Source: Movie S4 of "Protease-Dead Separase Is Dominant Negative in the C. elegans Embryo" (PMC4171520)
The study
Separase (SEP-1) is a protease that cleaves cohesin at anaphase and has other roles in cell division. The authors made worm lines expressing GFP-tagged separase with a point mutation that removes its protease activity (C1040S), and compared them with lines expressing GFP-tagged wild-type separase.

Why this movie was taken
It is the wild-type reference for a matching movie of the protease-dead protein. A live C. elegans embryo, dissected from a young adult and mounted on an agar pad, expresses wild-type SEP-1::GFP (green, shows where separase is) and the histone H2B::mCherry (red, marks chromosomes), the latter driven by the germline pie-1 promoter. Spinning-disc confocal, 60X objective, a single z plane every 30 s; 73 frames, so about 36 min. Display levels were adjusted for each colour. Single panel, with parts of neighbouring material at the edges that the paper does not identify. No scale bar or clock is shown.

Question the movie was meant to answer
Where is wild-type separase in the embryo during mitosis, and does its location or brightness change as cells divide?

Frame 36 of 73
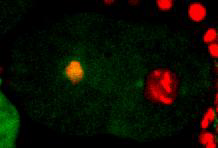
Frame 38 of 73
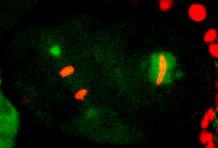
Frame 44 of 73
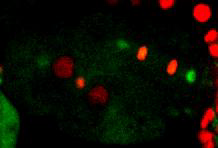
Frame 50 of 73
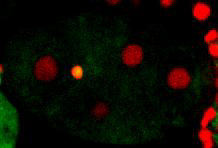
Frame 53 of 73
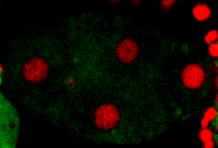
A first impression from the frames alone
Free histone leaves the nucleus before separase gets in. Seen: the diffuse H2B haze between chromosomes falls while SEP-1 is still dark in the nucleus (AB at frame 31, P1 at frame 36), and SEP-1 fills that space one or two frames later. The order recurs in several cells at different absolute times. Established: loss of free histone marks envelope permeability in this embryo. Inference: the barrier opens in grades, first to small proteins and later to the large separase complex, so opening itself could time separase access. Alternative: both can pass at once, but SEP-1 only becomes visible after its binding sites on chromosomes or spindle become competent, for example through CDK1 phosphorylation or microtubule entry.

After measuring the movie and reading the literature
No reliable histone-first order at nuclear opening
In a dividing worm embryo filmed every 30 seconds, the protease separase enters the nucleus in about the same step in which most free histone leaves it; only 2 of 4 measurable nuclei hint at an earlier partial histone loss, which chromosome condensation could equally produce.

As a worm cell enters mitosis, free histone leaves its nucleus and cytoplasmic separase comes in. The first reader saw the histone haze fall one or two frames before separase entered and proposed that the envelope opens first to small proteins, later to large ones. The tests that would decide this, tracers of several sizes and frames every few seconds, cannot be run on these movies.

What is seen: in 4 of 4 measurable nuclei (AB, P1, ABa, ABp) separase is excluded in one frame and inside the next, 30 s later. EMS is too dim to judge. The gaps between chromosomes look darker one frame early in 3 of 4. But chromosomes are condensing and moving apart then, so gaps catch less blurred chromatin light.

Reading red at matched distances from chromatin, in nine settings, splits the nuclei. ABa has 0.37-0.68 of its fall early and AB 0.05-0.52; P1 has at most 0.20 and ABp at most 0.09. So a partial early fall is found in 2 of 4 and a complete one in 0 of 4. In all four the haze reaches its lowest level only when separase enters. My first reading, from a single band, understated AB.

Other evidence also goes against a pure condensation account: whole-nucleus red drops one frame early in 4 of 4, by 8-38%, and ABa may simply have been sampled within a brief real lag, being slightly ahead of ABp. On the other side, AB haze fell well before opening while the nucleus was still growing, and in the protease-dead zygote separase reached 0.37 of cytoplasm before any haze fall. In that movie AB falls gradually and weakly early, and P1 is unreadable. The two meiosis movies begin too late.

The idea that separase is inside but invisible fits poorly for AB and P1, since an open nucleus should reach cytoplasmic level. Green clipped to black makes this weaker for ABa and ABp.

The source passages do not discuss this, and Figure 1 starts at metaphase. Nearest is PMC10355831, which uses free histone as the opening marker and finds stepwise pore disassembly; PMC11222656 shows histone leaving as a 128-kD tracer enters in oocytes.

Verdict, for these four nuclei: separase entry within one frame is seen; a histone-first order is not established. Condensation plus near-simultaneous exchange is likeliest (about 60%); graded opening is possible (about 20%) and untested.

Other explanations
1) Graded, size-dependent opening: about 20%. For: ABa, AB, the early drop in red sums. Against: P1, ABp, the S3 zygote; no nucleus with haze gone and separase still out; the size dependence itself has no test here.
2) Import of H2B stops, or H2B leaks through intact pores, before opening: about 10%. For: gradual haze fall in S3 AB frames 31-35. Against: it coincides with condensation and cannot be told from it.
3) Nucleus already open but separase invisible until binding sites mature: about 5%. Against: an open nucleus should fill to cytoplasmic level; AB and P1 stay at about 3-4 vs 24 and 13. Weaker in ABa and ABp, where cytoplasm is only 8-11 and the black clip matters. Binding may explain the later enrichment.
4) Focus change or display clipping alone: about 5%; contributes to the red sums and hides weak green.
Repeated frames: excluded, every successive pair differs.

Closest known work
Nearest: PMC10355831 (opened). C. elegans zygote; free mCherry::histone, with chromosomes classified out, marks permeability; pores come apart stepwise, early steps leave the barrier intact, and it opens when almost 60% of NPP-10N/NUP98 has left. Same marker; no large cytoplasmic protein compared with histone in the passages read.
PMC11222656 (opened): worm oocyte; non-chromosomal histone leaves at the onset of germinal vesicle breakdown and 128-kD GFP tetramer or tubulin enters and concentrates. Same two-way exchange; meiosis, no separase. It cites Hayashi 2012 (tubulin, about twofold, mitotic embryos), which I did not open.
PMC10760073 (opened): separase excluded from the prophase I nucleus, then accumulating around NEBD; meiosis, no lag to histone in the passages read.
PMC10216430 (opened): Dictyostelium, about 60-kDa nuclear marker leaves in prophase.
Left as new: only a possible lag under 30 s between histone loss and separase entry, not established here.

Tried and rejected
Percentile red in a chromatin-based mask: the mask shrinks with the chromatin. Red sums: focus and clipping; reported as evidence against me. Single 2.6-4.2 px band: too dependent on one setting; replaced by nine settings, which weakened my first verdict for AB. Settings with fewer than 8 pixels were left uncomputed. S3 P1 rejected: shares run from -1.94 to 4.31 on tiny baselines, and even the entry-frame fall is not stable. EMS and P2: too dim. S1 and S2: opened, nuclei already gone.

